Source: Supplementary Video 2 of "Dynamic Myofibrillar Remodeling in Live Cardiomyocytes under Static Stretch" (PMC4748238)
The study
The authors culture single neonatal rat ventricular cardiomyocytes for 5 days in collagen-coated microgrooves on an elastic PDMS membrane, apply a sustained 6% stretch along or across the grooves, and image the myofibrils live for up to 4 h.

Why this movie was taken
It belongs to the longitudinal stretch experiments, with stretch along the groove and the cell axis. The image is label-free second harmonic generation (SHG), shown in greyscale. The signal comes from sarcomeric myosin, so each bright band is the myosin-containing A-band of a sarcomere; Z-discs are not visible. Each image is a single focal plane, reconstructed from repeated line scans to show the resting (diastolic) state of the contracting cell. Single narrow panel; imaging interval 10 min. The printed clock, read as h:min after stretch, runs from 00:30 to 03:50. Yellow arrows in some frames were added by the authors. No scale bar is visible in the frames seen.

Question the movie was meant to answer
Does the pattern of sarcomeres along a myofibril change during sustained longitudinal stretch, and if so where and when?

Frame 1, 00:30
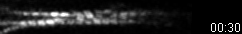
This neonatal ventricular cardiomyocyte carries its contractile machinery in myofibrils, chains of sarcomeres running along the cell and the groove. In each sarcomere, bipolar myosin thick filaments pull on actin anchored at the Z-discs, while titin bears much of the passive load. The ordered thick filaments generate the SHG, so each bright band is one A-band and the unlit gaps contain the I-bands and unseen Z-discs. Sustained stretch along this axis should lengthen the sarcomeres in series; known work on lengthened muscle shows that adding sarcomeres can bring each one back toward its working length. The experiment asks whether and where that happens within an existing myofibril.

Half an hour into stretch, the cell already has two main myofibrils with regularly repeating A-bands, and a thinner strand converges on one of them. Where the two run close together, the bands become oblique, broken and out of register, with a dark gap beside a bright A-band. Thick filaments there are probably less well aligned, or neighbouring myofibrils overlap. The signal fades farther along, which could mean sparser myosin or myofibrils leaving the focal plane. Without a pre-stretch image, I cannot say whether stretch caused this irregularity.

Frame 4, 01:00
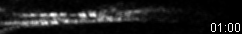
The distal part of the cell is moving outward from the proximal part, and the upper myofibril is becoming more ordered where the two meet. The distal sarcomeres shift by about half a band spacing in half an hour, while the proximal ones near the junction stay nearly in place and neither side visibly stretches its own spacing. The lengthening is therefore local to the junction. Two A-bands there that were oblique and partly joined to the lower myofibril are now compact blocks in line with the upper chain. The interval between them and the regular run widens from roughly one and a half to about two band spacings, and a faint band now stands alone midway in it.

That spacing would fit a sarcomere being completed or inserted, with thick filaments aligning under titin and Z-disc guidance. However, myosin signal was already present at this site at 00:30 and is weaker now, so an existing thin sarcomere that became separately visible as its neighbours moved apart is at least as likely.

The lower myofibril's bands blur and dim, then reappear crisply by 01:00, which suggests focal drift or passing misalignment rather than disassembly. Farther along, the bands remain tangled, so the reordering is local.

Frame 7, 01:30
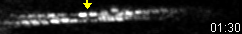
The upper myofibril shows more of its length as a regular sarcomere chain. The A-bands just beyond the tangled junction were already discernible half an hour after stretch; by 01:10 they separate clearly again from a diffuse streak, and by 01:30 regularly spaced bands continue toward the faint end of the cell. Thick filaments there are probably coming into register or into the focal plane. The brightening at 01:30 involves the junction and the lower myofibril too, so focus contributes and I would not infer new myosin synthesis.

The outward movement of the distal sarcomeres stops after 01:10, so the two halves of the cell keep a steady distance and the junction is, for now, holding its load. It remains disordered, although an off-axis patch beside it has condensed into a compact block, probably aligned thick filaments not yet in line with the main chain.

The authors' arrow marks the boundary between the two strong upper A-bands, which stay one normal spacing apart with no extra band between them. The faint band beside this pair persists without strengthening, so it may be a thin or partly out-of-focus sarcomere; addition remains unproven.

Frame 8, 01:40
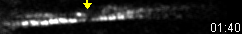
The chain gives way at the marked site within one 10-minute interval, and the sarcomeres on either side move apart. The proximal chain draws back and the distal chain moves outward, together about a third of a band spacing, and the proximal bands nearest the site move farther than those at the chain's far end. That fits a weak link yielding under load while its neighbours pull back, though a small simultaneous shift of focus makes the distances approximate.

Of the two strong upper A-bands beside the arrow, the distal one is gone. The proximal one is reduced to a small bright remnant with a dim edge, displaced about a third of a spacing away from the gap. Thick filaments may have tilted, slipped out of register or been pulled apart, all of which would weaken SHG without requiring myosin breakdown.

The lower myofibril brightens on both sides, and compact A-bands in series emerge from its former tangle, while the upper chain fades along most of its length. A focal shift toward the lower myofibril probably explains much of that exchange, so the faded distal upper sarcomeres need not be lost. Even in the lower chain, a dark break narrower than one spacing lies under the arrow, which supports a real local weak point. No added sarcomere is visible.

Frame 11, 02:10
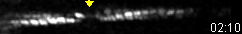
The marked region is losing detectable myosin order while the sarcomeres on either side largely hold their positions. The weak lower-myofibril bands at the gap's edges fade progressively, widening the dark break from about half a band spacing at 01:40 to more than one by 02:10. The flanks show no net separation to match, so continuing rupture and recoil does not explain the widening. Thick filaments at the gap's edges have probably tilted, lost register or left the focal plane; local disassembly is possible but unproven.

The proximal flanking A-band, only a remnant at 01:40, recovers a full-sized bright band by 02:00 to 02:10, so its thick filaments were not lost. On the distal side, a weak patch becomes a separate band by 02:10, two band spacings from that bright one. The place of one A-band between them is almost dark, with only a very faint bridge. The weak distal band could be a sarcomere starting to re-form, or the thin edge of the distal chain turning into register or focus.

Farther along, the upper chain regains regular bands from 02:00 as its lower neighbour dims. Those sarcomeres probably persisted out of focus. Stable sarcomere addition is still not visible.

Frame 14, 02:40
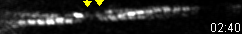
The marked gap is beginning to regain sarcomere-like spacing. At 02:20 a second weak A-band appears between the bright flanking band and the weak band already present on the distal side, so there is now one near each of the authors' arrows. With the bright band and the upper chain, they sit about one normal sarcomere length apart, which suggests that thick filaments are coming into register. The nearer band is not stable: at 02:30 it spreads into a dim plateau and at 02:40 it is still diffuse, while the farther one stays visible but merges with the oblique strand. These are at best immature sarcomeres, and existing myosin realigning or returning to focus could look the same.

The flanking segments have begun to separate slowly: the bright bands on either side of the gap move apart by roughly a third of a band spacing in half an hour. This could make room for a sarcomere, as insertion would require. The far end of the distal chain moves outward about twice as far as its near end, so that chain is also lengthening or straightening. Distal bands that brightened at 02:20 partly fade by 02:40, probably through focus or alignment.

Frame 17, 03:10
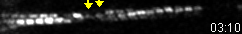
The marked gap now holds two small, separate A-bands, the clearest sign so far of sarcomeres forming or re-forming there. The myosin near the first arrow is diffuse at 02:40 and arched at 02:50. By 03:00 it is a compact spot, and it stays one at 03:10 despite a faint oblique tail. The second band separates from the oblique strand beside it, is brightest at 03:00 and slightly weaker at 03:10. Together they divide the interval between the bright flanking band and the distal upper chain into three steps, each about a normal sarcomere length or slightly longer.

Thick filaments are probably coming into register between new or repositioned Z-discs, perhaps along a titin and actin scaffold that still bridges the gap. Both bands give less than half the signal of the bright flanking band, so they contain little myosin or align it poorly. They may also be replacements rather than extra sarcomeres. Between the bright band and a distal band that can be followed from 01:30, I count four A-bands then and four now, although the interval has lengthened by nearly one spacing; the tangled junction makes the earlier count uncertain.

The flanking chains continue to drift apart slightly. Regular bands reappearing in the upper myofibril beyond the bright band probably reflect focus or alignment.

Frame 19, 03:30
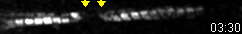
The marked gap is losing the sarcomere order it had begun to gain. The first small A-band fades to a smear by 03:20, while the second tilts into the oblique strand beside it; by 03:30 almost no ordered myosin signal spans the interval.

The flanking chains also draw apart by about half a band spacing, mostly after 03:20. Sarcomeres near the gap move farther than those at the chain ends, so each segment shortens slightly away from it. That pattern, like the first opening at 01:40, suggests that the thin link yielded under passive or contractile load, letting its neighbours pull back, although the small shift does not prove rupture. The smear appears before most of this movement, so loss of thick-filament order may have weakened the link rather than followed from its stretching.

Thick filaments in the gap probably tilted, dispersed or left focus. Distal bands also become oblique and shift in brightness, so focus contributes, but the still-bright flanks argue against a uniform focus loss. Stable sarcomere addition is not supported.

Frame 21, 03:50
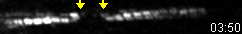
The link has not recovered: the two flanks keep moving apart while the gap is barely refilled. The separation grows by about a third of a band spacing from 03:30 to 03:50, mostly through outward movement of the distal chain. It continues more slowly in the last 10 minutes but does not stop. The weakened segment therefore still yields to load, or the distal part of the cell is still being drawn outward.

At the distal edge, order does improve. The oblique myosin gradually brightens and separates into two compact A-bands in series with the distal chain, so thick filaments there have probably rotated back into register, although a dim oblique strand still points into the gap. Inside the gap, two very faint patches are present at 03:40 and 03:50, roughly a sarcomere apart, with the nearer about one spacing from the bright flanking band. They may be sparse thick filaments on a remaining actin and titin scaffold, but they rise little above background.

Sarcomeres away from the gap keep nearly their original spacing throughout, so the lengthening is concentrated in this one segment. The dark interval is now about two spacings wide and has room for extra sarcomeres. That is compatible with attempted mid-myofibril insertion, but no mature, stable new sarcomere is shown.

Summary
In this cardiomyocyte, sarcomeres in series carry the stretch: myosin pulls on actin while titin bears passive load. At 00:30 two myofibrils meet in a junction of oblique, misregistered A-bands. The distal half moves outward until about 01:10, then pauses, and at 01:30 two strong A-bands beside the junction sit one sarcomere apart. At 01:40 order at this site fails and the flanks part by about a third of a spacing. By 02:10 a bright flanking band and a weak distal band lie two spacings apart, with the A-band position between them almost dark. A second weak band appears by 02:20, and the pair is clearest at 03:00 to 03:10, dividing a roughly three-spacing interval into sarcomere-sized steps. They are lost by 03:20 to 03:30 as the flanks draw apart again, and separation continues to 03:50. Over the movie the flanks separate by about two band spacings, while sarcomeres away from the gap keep nearly their original spacing. The system probably yielded at a weak link, in which sparse thick filaments came into register only briefly, perhaps along a surviving actin and titin scaffold.

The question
Partly. The sarcomere pattern does change, in mid-myofibril beside the junction rather than at the cell end. One of two adjacent A-bands at 01:30 disappears at 01:40; two weak bands occupy the gap from 02:20 and are clearest at 03:00 to 03:10. Their spacing and recurrence support attempted mid-myofibril insertion. They need not be additional, however: between the bright flanking band and a trackable distal band I count four A-bands at 01:30 and four at 03:10, in an interval nearly one spacing longer, so re-formation of lost or misaligned sarcomeres fits as well. The bands stay dim and are lost by 03:30, and 03:50 shows a wide gap with two barely visible patches, so stable addition is not shown. A single focal plane, invisible Z-discs, and no pre-stretch or unstretched control leave realignment, focus changes and injury possible, and causation by stretch unproven.

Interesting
First, nearly all the lengthening is taken up beside the early misregistered junction. Poor lateral register could mark a weak point where load concentrates and insertion starts. I am fairly sure of the location, but one cell cannot establish the cause. Mapping disorder before stretch in many cells, with labelled Z-discs and unstretched controls, would test it.

Second, A-bands in the gap appear and fade within about an hour. Nascent sarcomeres may be unstable until Z-discs and titin are fully integrated; I hold this with low to moderate confidence because focus varies. In growing fly flight muscle, sarcomeres are instead proposed to divide, one myosin stack splitting into two within an intact, tensed myofibril [PMC12239948]; here no A-band clearly splits, and the weak bands arise in a dark gap. Fast SHG z-stacks with fluorescent alpha-actinin and titin, plus myosin photobleaching, would separate assembly, division and realignment.

Third, separation comes in steps: an early drift, a pause, jumps at 01:40 and 03:30, and slow widening between and after. At both jumps the proximal sarcomeres near the gap move farther than those at the chain end, so the flank may shorten as a link yields. My confidence is low to moderate. Tracking every sarcomere while blocking contraction with blebbistatin, or cutting one myofibril by laser, would test this.

